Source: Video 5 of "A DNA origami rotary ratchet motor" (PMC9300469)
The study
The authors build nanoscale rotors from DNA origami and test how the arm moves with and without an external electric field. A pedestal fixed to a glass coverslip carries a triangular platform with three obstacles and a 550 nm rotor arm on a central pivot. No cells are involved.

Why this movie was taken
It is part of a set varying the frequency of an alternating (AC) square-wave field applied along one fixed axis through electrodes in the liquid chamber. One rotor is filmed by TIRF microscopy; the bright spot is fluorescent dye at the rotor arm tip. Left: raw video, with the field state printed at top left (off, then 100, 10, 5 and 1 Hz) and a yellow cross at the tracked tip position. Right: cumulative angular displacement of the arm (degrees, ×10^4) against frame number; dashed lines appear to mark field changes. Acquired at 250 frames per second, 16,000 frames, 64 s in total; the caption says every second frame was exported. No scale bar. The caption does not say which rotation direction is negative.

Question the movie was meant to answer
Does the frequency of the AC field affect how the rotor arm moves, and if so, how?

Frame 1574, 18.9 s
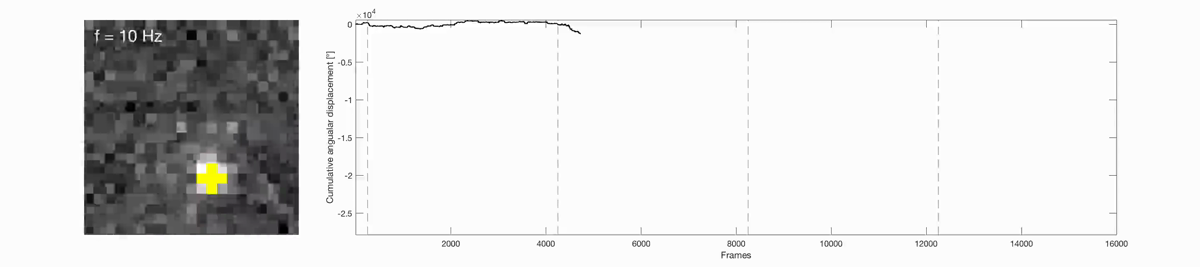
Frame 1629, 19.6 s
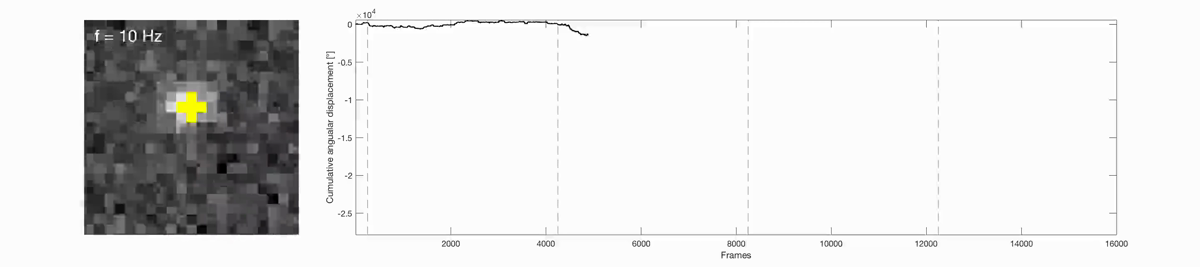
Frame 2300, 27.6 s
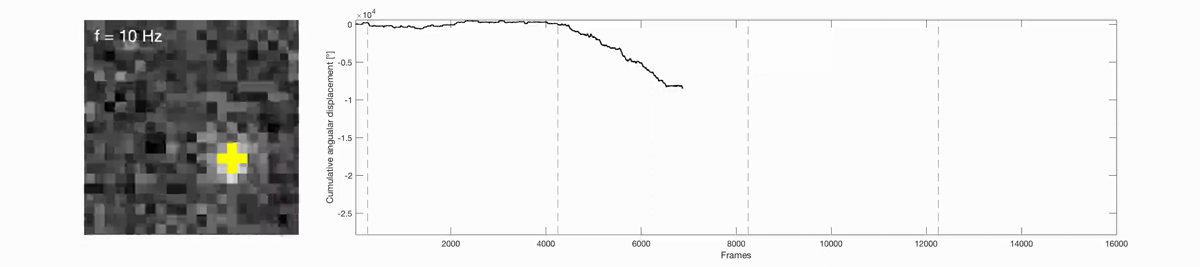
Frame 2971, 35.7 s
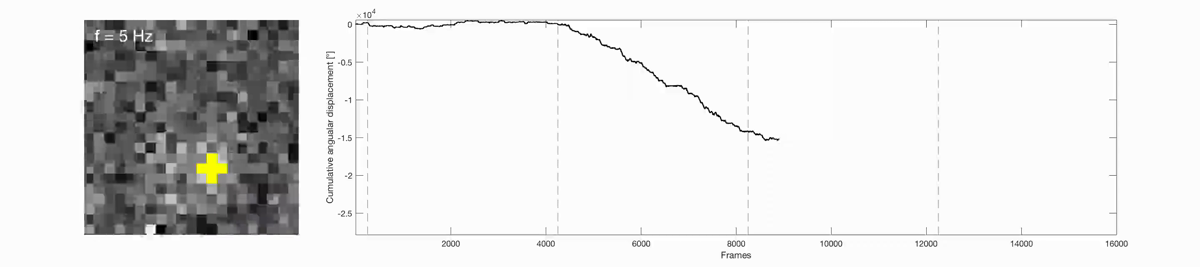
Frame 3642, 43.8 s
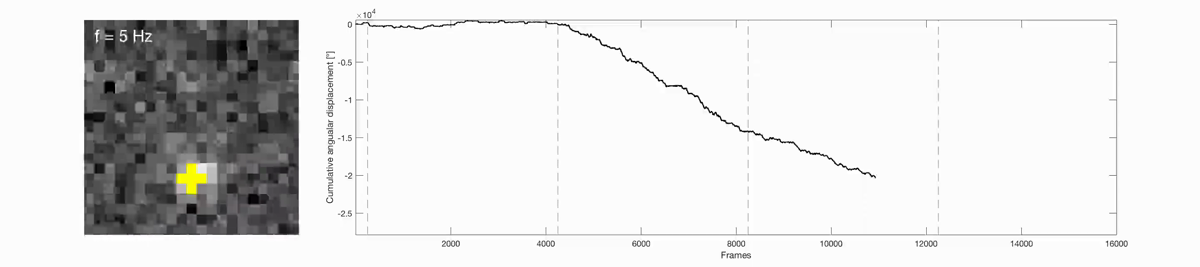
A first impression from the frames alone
The pair of driven orientations may differ between 10 and 5 Hz: nearly opposite at 10 Hz, often only a sixth to a quarter turn apart at 5 Hz. Seen: in the 10 Hz sheet frames the tip is mostly near the top (19.6, 21.9, 27.4, 31.1 s) or the bottom to lower right (18.9, 23.8, 25.6, 29.2, 32.9 s). In the 5 Hz sheet frames it is mostly at the bottom (35.7, 38.4, 40.2, 43.8, 44.3 s) or right (34.7, 42.0, 43.9 s), with one upper-right view at 36.6 s, and never in the left sector it favours at 100 and 1 Hz. Known: a force reversing along one axis should pull an end-pivoted arm toward opposite directions. Inference: during the longer 100 ms push the force may fade, letting the arm relax from the top back toward the right-hand well; this would also foreshadow the loss of following at 1 Hz. Unequal pushes, or a well that stops the arm short, are alternatives. The sheet frames are few and sample the field cycle unevenly.

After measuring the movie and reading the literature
Rotor uses similar positions at both speeds
When every available frame is sorted by its moment in the field cycle, a DNA rotor arm swings between roughly the same two directions at 10 and at 5 field cycles per second in both motors tested, and it shows no detectable sliding back before the field reverses.

The arm of this DNA motor carries dye at its tip. A field along one axis reverses its pull every 50 ms at 10 Hz and every 100 ms at 5 Hz. From a few stills, the first reader suspected that the arm points to nearly opposite directions at 10 Hz but to two closer directions at 5 Hz, perhaps because the longer push fades and the arm slides back to a well on the right. No current record exists and the field sign is not shown, so the cause cannot be tested directly and reversal time must be inferred.

I tracked the tip in 593 decoded frames; an independent brightness peak agrees with the printed cross. Angles lock to 10.026 and 5.015 Hz well above shuffled limits, so the movie can be folded on the field.

Folded, the two frequencies look alike: mean directions 43 and 277 degrees at 10 Hz, 55 and 287 at 5 Hz, separated by 127 and 129 degrees. The top, nearly absent from the 5 Hz stills, holds 34% of frames. Narrowing is significant in 0 of 2 sweep motors. Against this, one wider window gives a narrowing of 24 degrees with an interval of -52 to +1, and the upper direction in Video 6 differs by 18 degrees (p = 0.022). A modest change is not excluded.

Sliding back is not seen. Right-well occupancy at 5 Hz is 21% early and 25% late; the test would always have found half the late frames sliding, and 30% in three of four trials. Across four motors, backward sliding was detected in 0 of 8 half-cycles. Arms do not always hold still, however: Videos 1, 2 and 6 shift within some pushes, always in the motor's own net direction. I infer delayed forward steps, or leakage from the next reversal.

One smaller difference stands with caution: fewer left-sector frames at 5 Hz (10 of 147 against 24 of 148, p = 0.017, uncorrected, one motor). Longer pushes giving more time to clear a well would explain it; a related rotor is published as missing faster switches (PMC11066961).

The source paper plots this sweep as cumulative angle and turns per cycle and describes six wells; I found no phase-resolved angles in what I examined. The contrast is best explained by few, unevenly timed stills, though a sheet this lopsided has only about 2% chance. Separately, neither sweep motor follows the field at 1 Hz, a cause left untested.

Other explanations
1. Force fading within 100 ms, with return to the right well: unlikely (about 5%). For: no following at 1 Hz in either sweep motor. Against: no late rise here, with power 0.75 for 30% and 1.0 for 50% sliding frames; 0 of 8 half-cycles backward; locking stronger at 5 than 10 Hz. Weaker fading is untested.
2. Wells stop the arm short of the field axis at both frequencies: likely (about 65%). For: means about 130 deg apart, not 180, in both motors; the paper shows six wells. Against: crosses are quantised to whole pixels (about 16 deg), which also makes clusters; averages over mixed wells are not well positions.
3. Longer push lets more arms clear the left-hand dwell: plausible (about 60%). For: 10/147 v 24/148, p = 0.017; lower half-cycle 8/73 v 18/75, p = 0.051. Against: one motor, post hoc, uncorrected.
4. Tracking error: excluded as a main cause.

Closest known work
PMC9300469 (opened; source): same motor and sweep, explains well-to-well switching, does not plot angle against field phase. PMC11066961 (opened; Rothfischer et al. 2024), nearest other paper: similar origami rotor under a switched uniaxial field, two wells about 180 deg apart, speed rising 1 to 5 Hz and falling at 10 Hz because the overdamped arm misses switches. Same: wells plus switched field, missed switches at higher frequency, which fits the extra left dwell at 10 Hz. Differs: no obstacles, higher voltage, viscous buffer; no frequency-dependent orientation pair in the passages returned. PMC13579214 (abstract only): magnetic control. Nothing of the claimed contrast is left as new.

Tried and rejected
Folding at nominal 10 and 5 Hz was weaker than at 10.026 and 5.015 Hz. Assigning the first reader's stills to half-cycles: frame numbers mostly guessed, and several 5 Hz stills fell in the unexpected half, so not used. Label detection was noisy from compression; only large jumps were used. Step-size comparison: aliased at 10 Hz. Folding at 1 Hz: no signal. Window offsets of -0.1, 0, +0.1 half-cycle were all run; p values are uncorrected.

